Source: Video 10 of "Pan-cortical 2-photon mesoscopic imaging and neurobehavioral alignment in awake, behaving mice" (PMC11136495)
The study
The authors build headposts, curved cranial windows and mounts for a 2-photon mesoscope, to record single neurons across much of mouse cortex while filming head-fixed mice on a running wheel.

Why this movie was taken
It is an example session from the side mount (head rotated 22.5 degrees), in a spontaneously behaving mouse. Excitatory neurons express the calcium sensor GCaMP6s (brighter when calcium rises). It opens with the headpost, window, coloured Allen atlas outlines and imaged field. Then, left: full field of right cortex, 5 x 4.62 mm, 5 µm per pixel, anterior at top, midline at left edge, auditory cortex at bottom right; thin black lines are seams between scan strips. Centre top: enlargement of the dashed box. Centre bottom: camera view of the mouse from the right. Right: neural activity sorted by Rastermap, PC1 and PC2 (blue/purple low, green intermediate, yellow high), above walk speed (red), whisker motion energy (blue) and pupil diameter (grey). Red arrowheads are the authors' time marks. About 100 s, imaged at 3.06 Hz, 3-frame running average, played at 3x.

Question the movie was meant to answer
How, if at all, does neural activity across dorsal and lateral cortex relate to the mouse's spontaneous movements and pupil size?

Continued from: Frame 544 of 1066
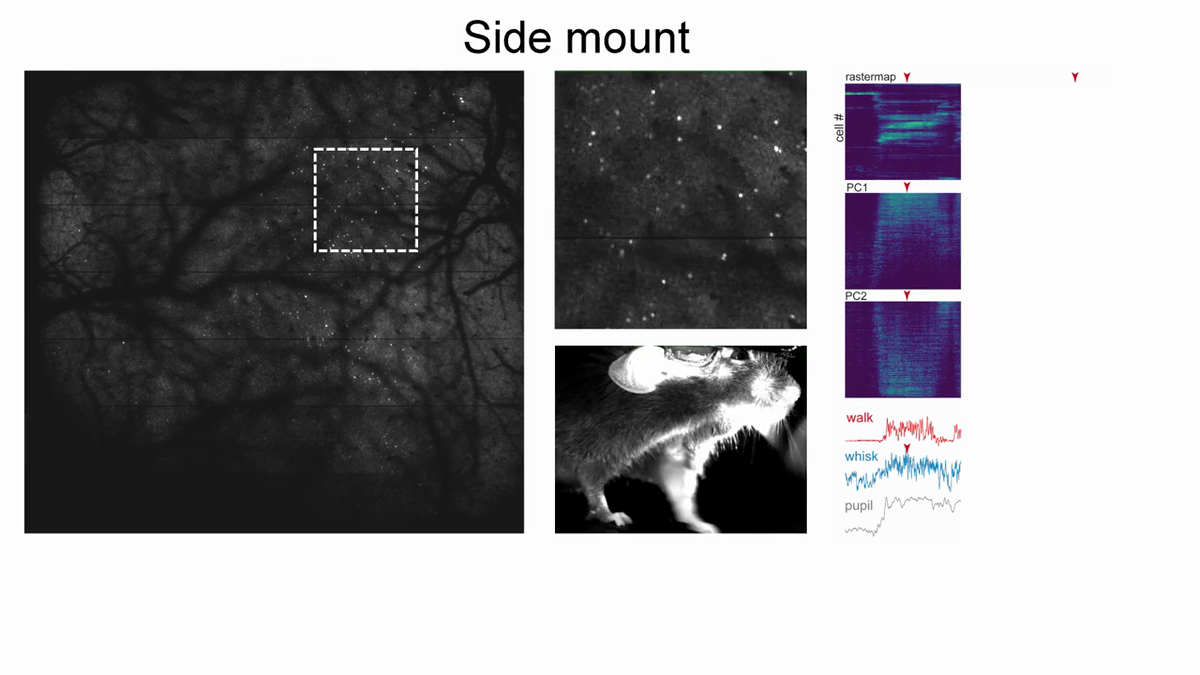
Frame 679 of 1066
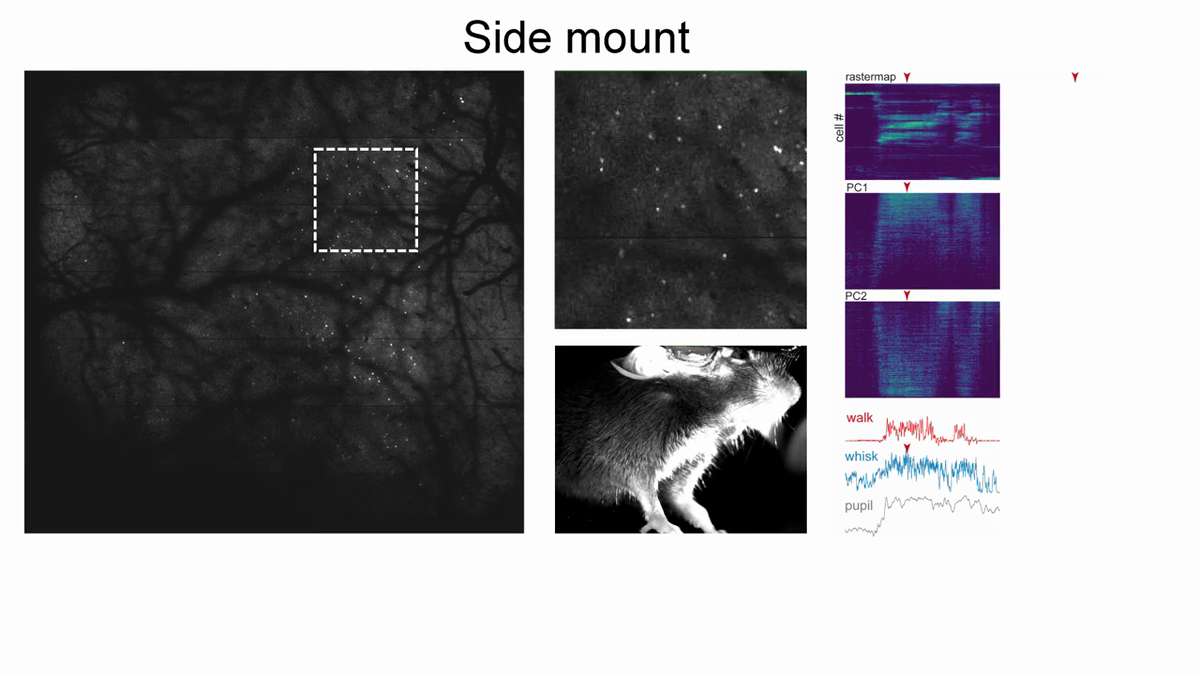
Cortex re-enters the running state for one short bout and leaves it again, which repeats the earlier test. The mouse walks for a few seconds, and the middle Rastermap bands, the strong PC1 rows and the lower PC2 rows all reappear, then fade after it stops. The pupil stays well above its starting size with only a modest decline. Whisking again outlasts walking, by about three seconds, and the lower PC2 rows lose most of their signal in that gap, so they look tied to locomotion or its limb feedback more than to whisking or pupil size. The weaker second response may simply reflect a shorter bout and slow GCaMP6s.

The bottom Rastermap group does the opposite: it dims to about a fifth during the walk and comes back, stronger than before, once the mouse stops. It was silent in the first quiet stance, so it probably marks stillness while aroused rather than stillness alone. The narrow band active at rest remains low despite reduced whisking, supporting its link to low arousal.

After the stop the mouse makes two small whisking bouts, each with a brief shift of ear and forelimbs. They bring only slight activity, most visible in anteromedial cortex. In the enlargement several cells dim while a few near its lateral edge stay bright, and bright neurons remain posterior to the box, so stopping does not silence all of cortex.

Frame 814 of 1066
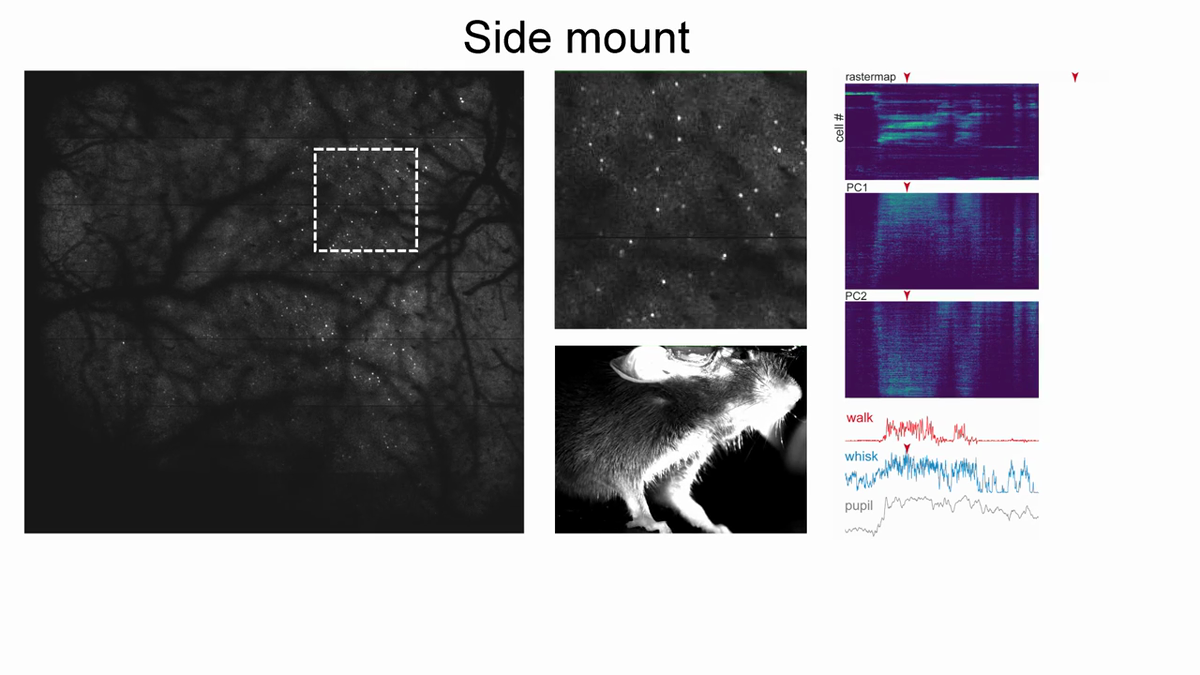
Cortex now answers brief movements without sustained walking. After the stop, whisking falls almost to nothing and the strong running bands stay low. Two separate whisking bouts then arrive with two short activations, most clearly in the upper PC2 rows and the middle PC1 rows, while the lower PC2 rows stay nearly silent. The lower PC2 rows therefore probably need locomotion or its limb feedback, whereas the upper rows follow brief movements or arousal surges.

These bouts are not whisking alone: each time the mouse also shifts its forelimbs, trunk and ear, although the wheel barely turns. In other mice, spontaneous whisking bouts come with whole-body twitches and pupil dilation that grow with the whisker movement (PMC13326863). Whisking during the first quiet stance, when the body was still, evoked much less, but it was also weaker, so the larger response here need not mean that residual noradrenaline or acetylcholine has raised cortical responsiveness. The activations are regional. The first is strongest in posterior cortex, the second in anteromedial cortex, and the far lateral edge hardly changes.

The bottom Rastermap group, active in stillness, persists around both bouts, while a narrow lower group holds its signal through the still period and fades around the first bout. In the enlargement, several cells brighten while the lateral-edge cluster dims, showing recruitment of different neurons.

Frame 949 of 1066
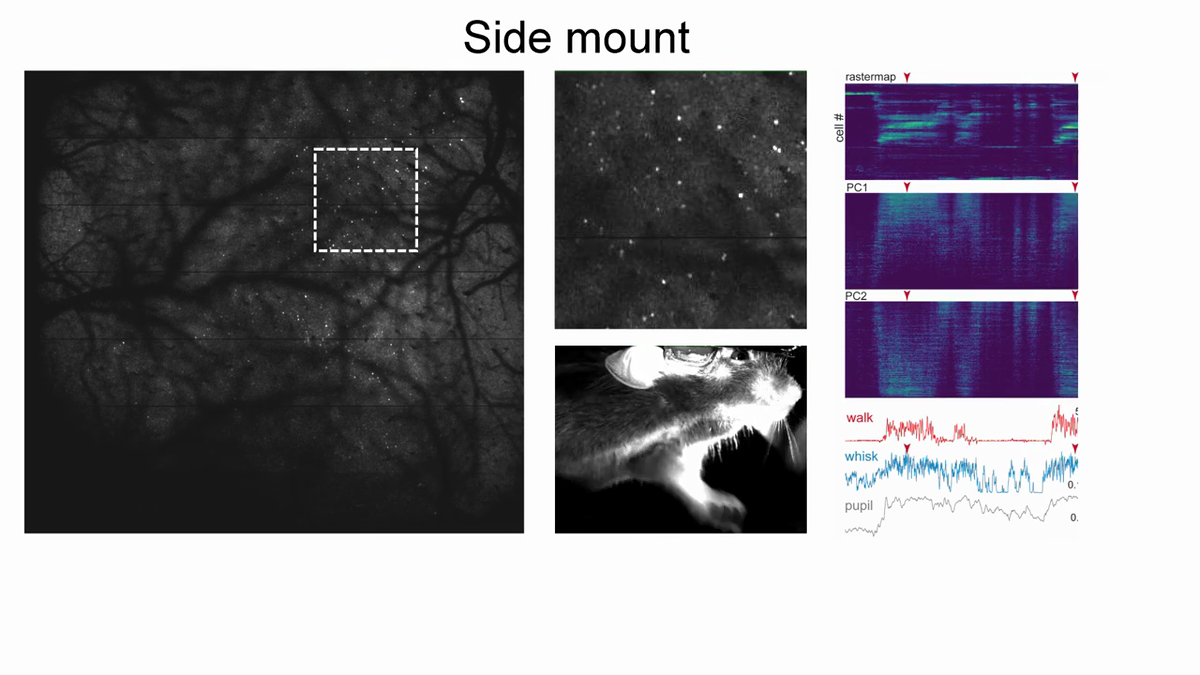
Cortex re-enters the running state a third time, and largely the same neuron groups are recruited in a similar order. After a short, nearly still pause, whisking returns and the pupil widens about two seconds before the walk trace rises, and the mouse goes on to long strides. In other mice, whisking and pupil dilation also tend to begin shortly before locomotion (PMC13326863).

The neurons then come on in sequence. Upper PC2 rows brighten briefly, as at the first onset; the early middle Rastermap band follows, with the lower PC2 rows rising behind it; and the slow middle band is still building several seconds later, even as speed falls from its peak. Repeating the first run's order suggests a reproducible progression from a transition signal to a sustained running signal. The regional pattern repeats too: the glow rises most in anteromedial cortex and least at the far lateral edge and in the box.

The walk trace peaks higher than in the first run, yet the population signal is not clearly stronger. These cells may therefore report the running state more than its speed, although slow GCaMP6s and a short bout could hide scaling.

The bottom Rastermap group, active during aroused stillness, already weakens in the pause and is almost silent once running is established, perhaps through local inhibition or loss of its drive. The enlargement still shows scattered bright neurons, with the lateral-edge cluster brighter again, among many dim ones, so even vigorous running recruits cortex selectively.

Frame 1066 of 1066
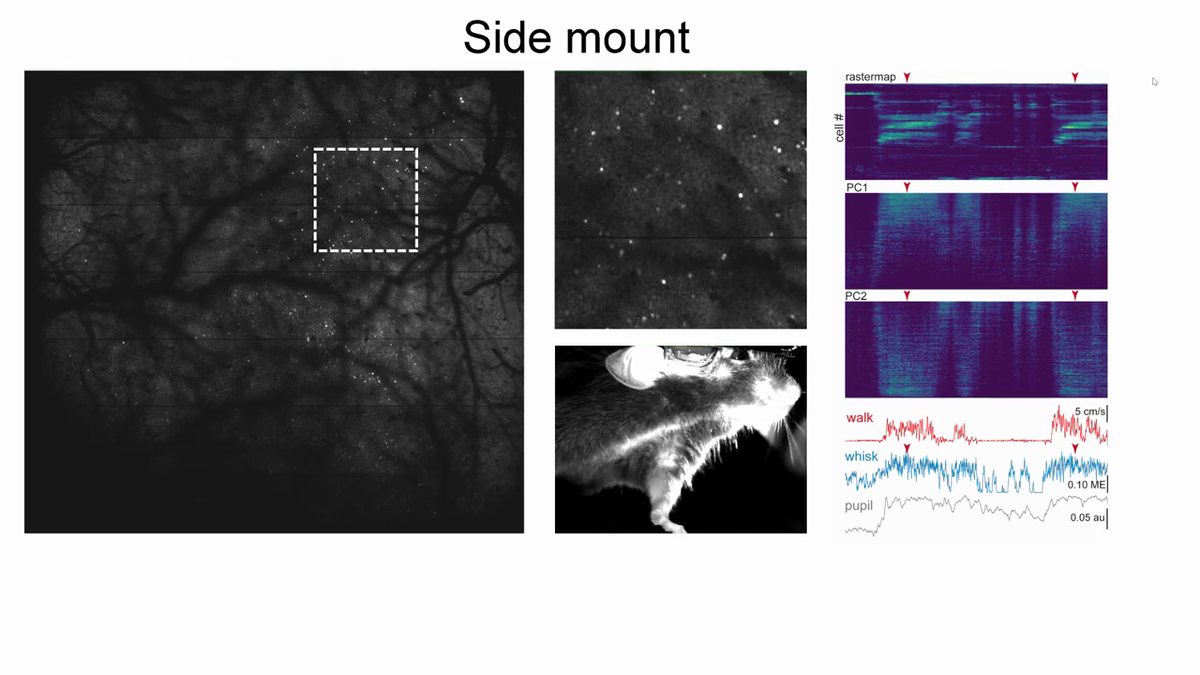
Cortex largely holds the running state to the end, but not unchanged. The mouse goes on stepping, with whisking high and the pupil large apart from small dips. Its speed is uneven: it drops almost to zero for a second or two, recovers, then falls close to zero again. Through the first drop the middle Rastermap bands, upper PC1 rows and lower PC2 rows barely change, so they do not follow moment-to-moment speed, although one or two seconds is short enough for slow GCaMP6s to bridge.

Toward the end the pattern shifts part of the way to the one seen at stops: the slow middle band and the lower PC2 rows weaken while the upper PC2 and middle PC1 rows brighten, then ease. This may mark a move toward stopping or a change of gait, although the panels are not aligned closely enough to pair it with one slowing of the wheel.

In the enlargement some cells dim and one near its centre brightens, while the lateral-edge cluster dims but stays lit, so a fairly steady population hides turnover.

Across the session, activity follows behaviour through distinct groups: some favour locomotion, some brief movements and transitions, some quiet, some aroused stillness. Motor feedback, sensory return and neuromodulators could all drive this, but three runs in one mouse show correlation only. The sorted rows carry no area labels, yet the field itself shows that running raises activity most in anteromedial cortex.

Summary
Excitatory neurons of right cortex form distinct groups whose firing, reported by GCaMP6s calcium, follows the mouse's behavioural state. Times are approximate seconds on the plotted traces, taking their width as 100 s; the recording starts to play near frame 147, after a held still. The field and camera slip against the traces by up to about 2.5 s, so finer order between panels is not reliable.

At 0–11 s the mouse stood with a small pupil and moderate whisking, and most neurons were quiet except a narrow Rastermap band. At 11–14 s it shifted its body, its pupil widened, activity rose broadly and the quiet band faded. During the first walk (15–35 s) one middle band peaked early and another built for about ten seconds. These bands fell as walking stopped, while whisking continued, then returned more weakly in a short walk (41–47 s). Two movement bouts (62–71 s), whisking plus shifts of forelimbs and trunk with almost no walking, came with brief activation. From 79 s to the end, running again recruited largely the first-run groups, in the same order.

Motor feedback, limb and whisker input, noradrenaline and acetylcholine probably combine to drive this.

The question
The movie answers partly. Neural activity clearly rises with movement and arousal, but not uniformly. Middle Rastermap bands and lower PC2 rows favour running (frames 409, 679, 949), upper PC2 rows mark stops, starts and brief movements (frames 544, 814), one band favours the initial quiet state (frame 274), and a bottom group favours stillness while aroused (frame 679). Over the whole trace the middle bands correlate about equally with walking, whisking and pupil size (r roughly 0.6–0.75). The stops separate them: running-related activity fell while whisking and pupil were still high (frames 544, 679).

Dorsal and lateral cortex can be compared roughly. The glow with running rises most in anteromedial cortex, strongly but more transiently in posterior cortex, and least in the dashed box and far lateral edge; vessel shadows change less than most of the tissue. Single cells that follow the middle bands are scattered across the whole field, about twice as often anteromedially as posteriorly. In voltage imaging of other mice, running speed also went with depolarised limb motor cortex and, on average, hyperpolarised barrel cortex (PMC5883328). Area borders are not drawn on the recording, and three runs in one mouse show correlation, not cause.

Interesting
1. The quiet-state band fades as the first movement begins and does not clearly return in later pauses, when a different group is active. Its neurons, matched mostly to lateral cells, may be suppressed by lasting arousal. Moderately unsure: lateral drift was under a few micrometres and baseline glow did not decline, so bleaching is unlikely, but a depth shift is possible. Test: record until the pupil constricts fully, with a calcium-independent reference fluorophore, then block noradrenergic receptors.

2. Early whisking with a still body evoked little activity, whereas later bouts that recruited many neurons included forelimb and trunk movement and stronger whisking. Body movement may matter more than whisking or pupil size. In other mice few barrel-cortex neurons respond to whisking alone and many more to running (PMC6565743). Moderate confidence, with two large and two small bouts. Test: match bouts by whisking amplitude and body movement across pupil sizes, and silence locus coeruleus or basal forebrain.

3. Running groups barely change when speed briefly drops almost to zero in the last run, so they may encode running state more than speed. Cholinergic axons in mouse visual cortex carry such a binary signal (PMC11281783), although in barrel cortex about 40% of neurons vary with run speed (PMC6565743). Moderately unsure, because slow GCaMP6s and averaging could bridge the drop. Test: a motorised treadmill with speed steps and a faster indicator, mapping these cells to atlas areas.

